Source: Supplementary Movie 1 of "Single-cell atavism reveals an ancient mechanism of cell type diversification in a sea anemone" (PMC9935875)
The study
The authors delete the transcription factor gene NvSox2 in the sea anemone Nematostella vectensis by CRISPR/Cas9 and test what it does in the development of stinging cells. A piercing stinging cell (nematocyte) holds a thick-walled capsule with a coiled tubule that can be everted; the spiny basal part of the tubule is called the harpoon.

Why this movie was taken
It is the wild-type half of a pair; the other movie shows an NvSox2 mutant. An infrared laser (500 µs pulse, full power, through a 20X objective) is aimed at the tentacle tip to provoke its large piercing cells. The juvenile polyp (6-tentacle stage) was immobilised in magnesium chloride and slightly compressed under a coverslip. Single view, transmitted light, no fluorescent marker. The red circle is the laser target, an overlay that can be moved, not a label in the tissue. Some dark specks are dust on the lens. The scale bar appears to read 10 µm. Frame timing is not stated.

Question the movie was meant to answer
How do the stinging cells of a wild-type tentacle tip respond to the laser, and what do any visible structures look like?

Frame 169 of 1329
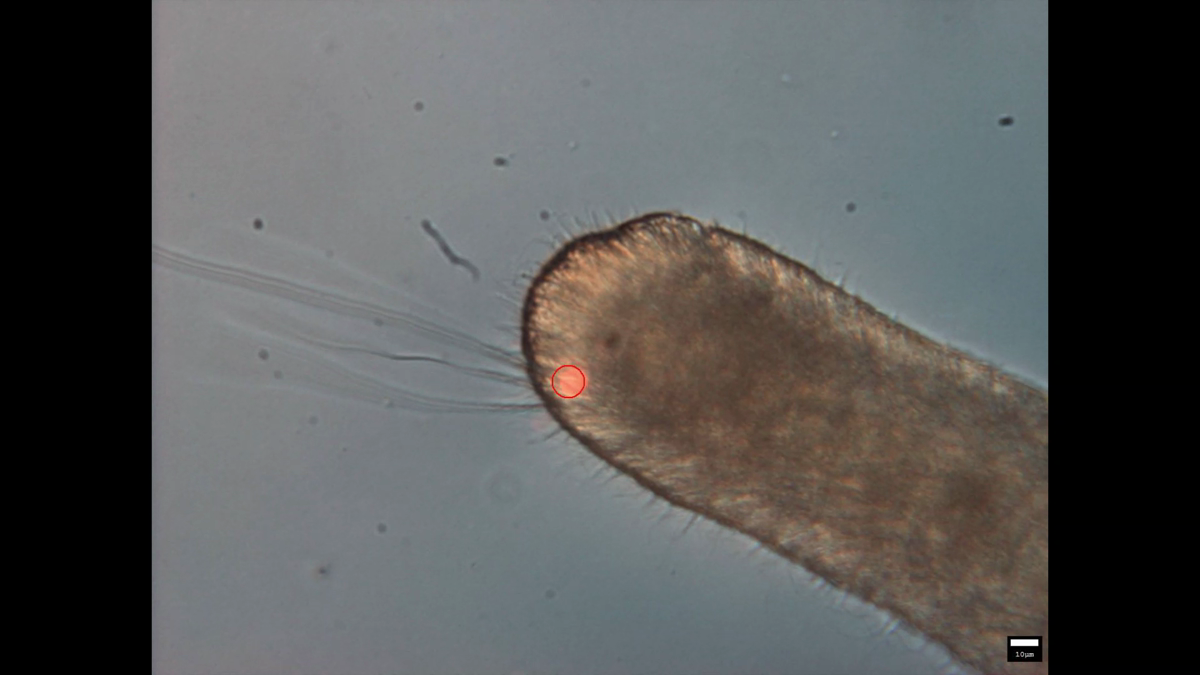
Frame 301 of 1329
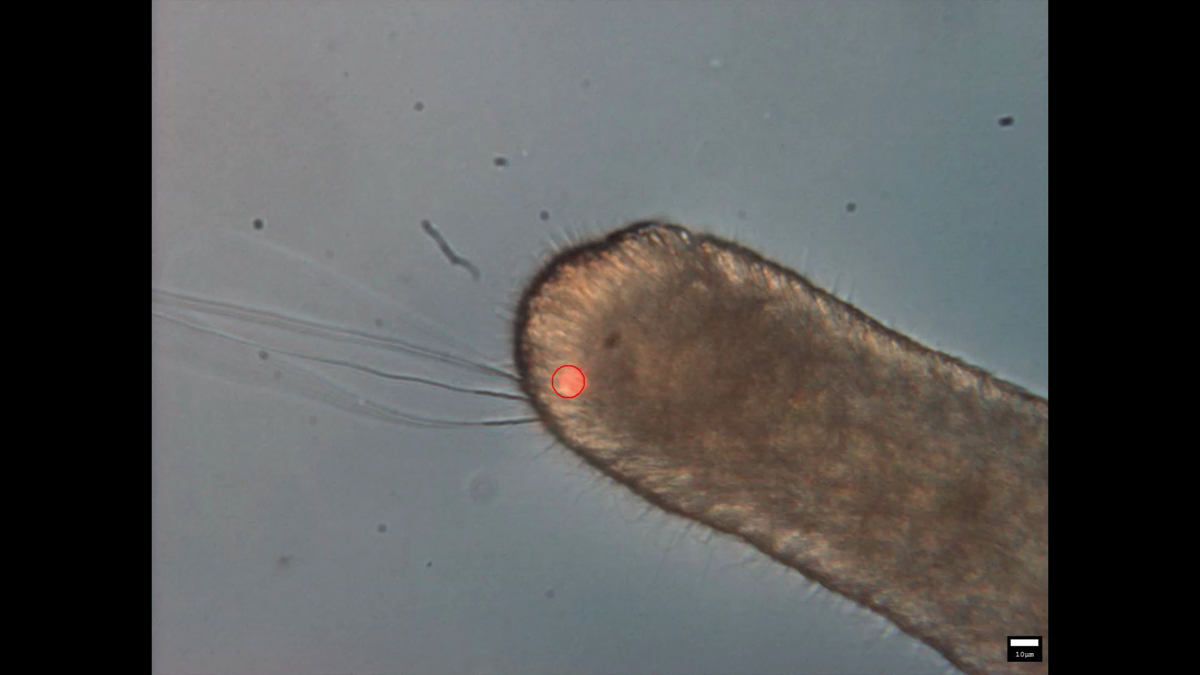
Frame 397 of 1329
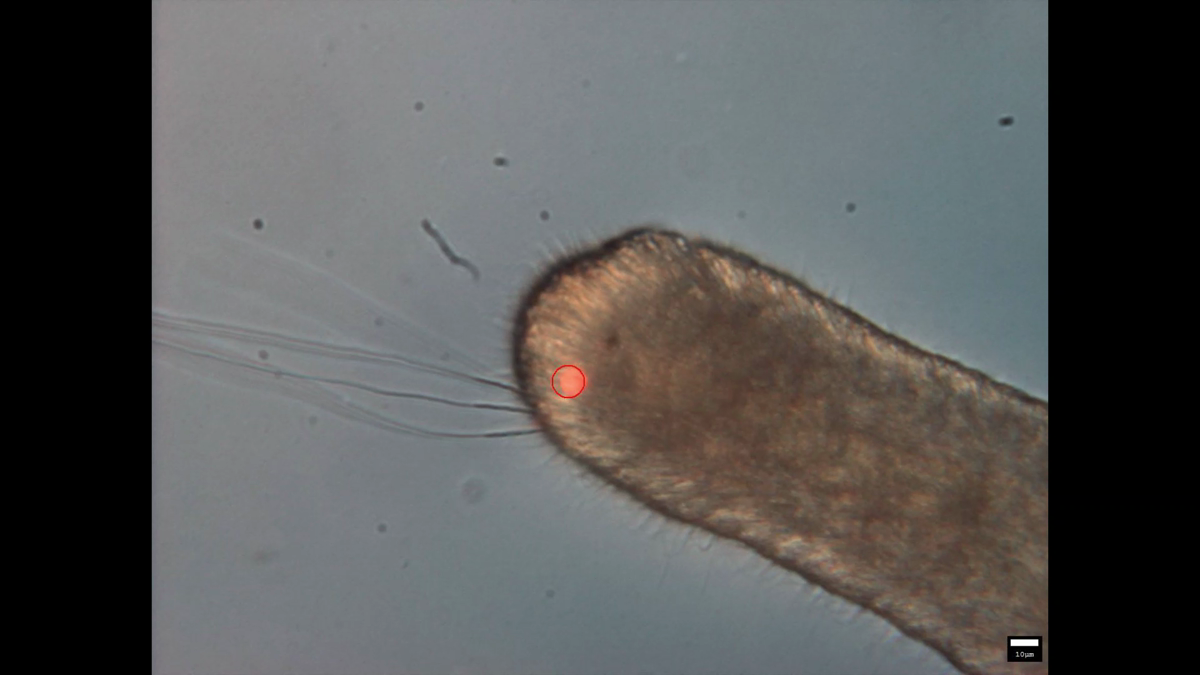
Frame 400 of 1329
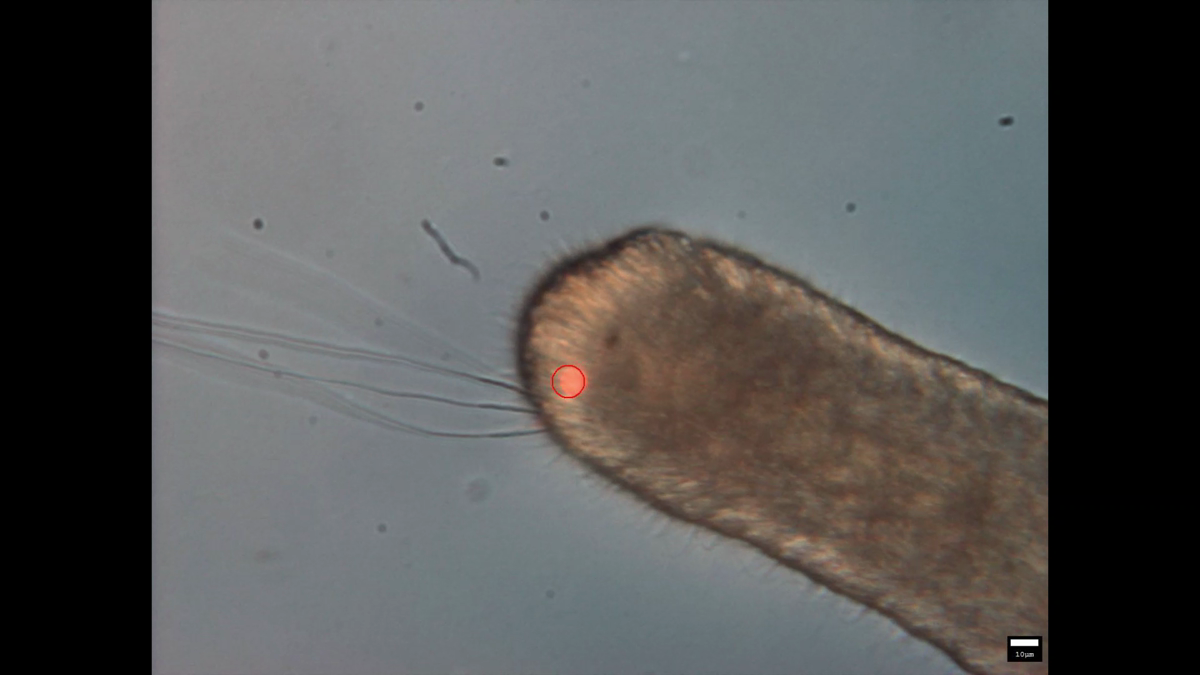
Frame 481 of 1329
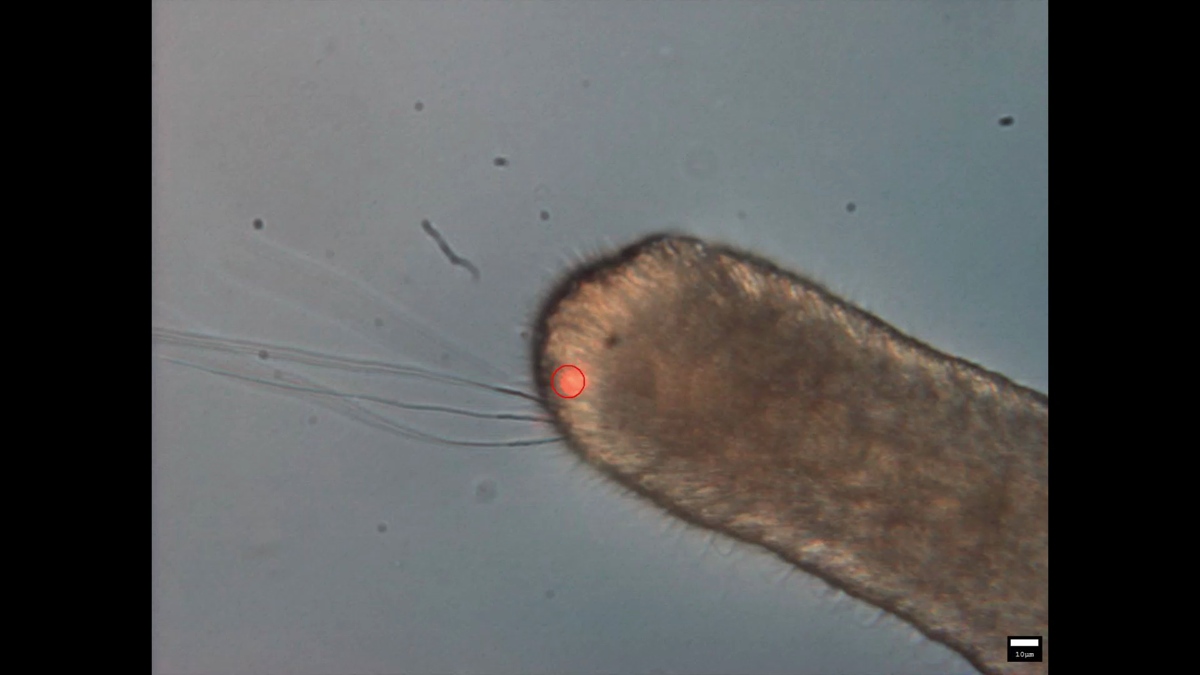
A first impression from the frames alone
Tubules elongate over many frames and slow down, possibly far slower than the textbook millisecond discharge. Seen: first-burst tubules emerge by frame 73 and reach about 115 µm by frame 85. Second-burst tubules emerge by 997, reach about 45 µm by 1000, 100 µm by 1006 and 130 µm by 1018, then level off. Established: elongation normally takes milliseconds (PMC9205923). Inference: the manual-looking repositioning and strong motion blur around frame 691 suggest an ordinary camera rate rather than high-speed recording. If so, most of the tubule everts on a scale of tenths of a second, with declining drive. This could be a slow late phase, an effect of high magnesium, or incomplete capsule opening by heat. Frame timing is not stated, so the speed itself is not established.

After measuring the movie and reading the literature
Anemone sting threads lengthen gradually, perhaps over seconds
After a laser pulse the long thin part of a sea anemone's sting thread lengthens over tens of video frames in the wild type and up to hundreds in a mutant, which indirect timing suggests is tenths of a second to several seconds rather than milliseconds, for a reason not tested here.

A piercing stinging cell fires in two acts: a spiny harpoon is thrown out, then a long thin tubule turns inside out through it. The first reader asked whether the second act is truly slow here.

Three needed tests could not be run: the frame rate is not recoverable, there is no high-speed recording, and there is no control without magnesium or laser. So the speed is inferred and its cause is untested.

The gradual elongation itself is there, in 3 of 3 traceable wild-type bundles (one animal) and 2 of 2 mutant tubules (one animal). In the wild type, one bundle reaches about 22 µm at frame 76, 90 µm at 82 and 134 µm at 91, then runs off the image, so its plateau means nothing. Two others slow within the field, but they are defocused groups of tubules. The mutant shows single sharp tubules. One is 33 µm long at frame 56, creeps to 45 µm by 300, then jumps to 63 µm by 331; after that its tip lies beside a dust fibre and cannot be judged. The other goes from 41 to 76 µm in 20 frames after a slow start and ends at 90 µm. No wild-type bundle paused and restarted.

Is this slow in real time? Both files repeat source images at the same ratio, one per 3.115 file frames; if the file is 30 fps, as the 30-frame keyframe pattern suggests, that is about ten images per second. Free particles jitter by a median 0.017 µm² per three-frame step over 15 tracks, about 18 times more than 14 dust specks. For a particle about 2.4 µm wide this implies about 0.1 s per step. Against this, the movie's scale bar disagrees with that of Fig. 5d; the figure's scale would cut the clock to about 0.02 s. Some tracks give lower values, and flow inflates others. Either way, millisecond recording is unlikely. I infer about 0.6-1.3 s for the wild type, about 3 s and at least 9 s for the two mutant tubules, with perhaps fivefold uncertainty downward.

Animals were in 7.14% magnesium chloride, compressed and hit at full power; any of these could weaken discharge. Genotype cannot be compared from one animal each.

The paper shows end states and notes incomplete mutant discharge (Fig. 5), not kinetics. PMC9205923, in the same species, separates a fast shaft from a later tubule but quotes milliseconds. Related parasite organelles take from 0.07 s to over 10 s. What is left as new is a probably slow tubule phase in a free-living anemone under these conditions.

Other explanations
1. High-speed recording played slowly, true millisecond eversion (about 8%). For: no frame rate is stated. Against: particle jitter, shared 3.115 cadence, hand-like repositioning.
2. Finished tubules drifting or coming into focus (about 5%). For: wild-type bundles are defocused. Against: in 2 of 2 mutant tubules a sharp tip advances from a fixed base.
3. Several tubules firing at different times within a bundle mimic one slow tubule (about 25% as a contributor, wild type). Against: 2 of 2 single mutant tubules also elongate gradually.
4. Cause of slowness, none tested: magnesium, compression or laser damage (about 50%); an intrinsically slow late phase (about 35%); unclear (rest). Genotype may add to it: the paper says mutant tubules did not fully discharge, but the wild type/mutant comparison is one animal each.
5. Declining speed is field edge, path end or defocus rather than loss of drive: true for burst 1 upper, possible for burst 2 left, and it is the dust fibre for the late standstill of mutant tubule 1.

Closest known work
Nearest, PMC9205923 (opened): same species; separates shaft discharge, shaft eversion and tubule eversion; frames 5 ms apart, shaft eversion too fast to catch; thread elongation 'completed in milliseconds' (citing other work); tubule eversion described as repeating until complete or obstructed. Its movies could not be viewed. Same: fast shaft, later tubule. Left as new: elongation lasting tenths of a second or more, uneven in 2 mutant tubules.
PMC5064783 (opened): Myxozoan polar tubules, 0.07 s eversion in one species, more than 10 s in another. Same: slow eversion in a cnidarian organelle. Differs: parasite, NaOH trigger.
PMC7250568 (opened): Nematostella discharge counts, no kinetics in the passages read. PMC3944512 (opened): no eversion time in the passages found. PMC4321713, PMC3279420: search results only, not opened.

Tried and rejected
- Acquisition rate from the file: no mp4 or metadata.
- Movie 2 particles as a clock: too few moving particles.
- Particle windows 300-480 and 700-760: larger values and faster-than-linear MSD in many tracks, so flow or stage motion; not used. Window 1040-1320 gave mixed values (0.0016-0.034 in the part printed before truncation).
- Compression simulation: no output. The dust null does not test a moving spot.
- Burst 2 upper bundle: trace jumps from 54 to 123 µm; dropped.
- Mutant tubule 1 after frame 331: tip beside the dust fibre; my earlier 17 s figure is withdrawn.
- Eight searches: nothing found on seconds-long eversion in a free-living anemone; older closed literature not reached.

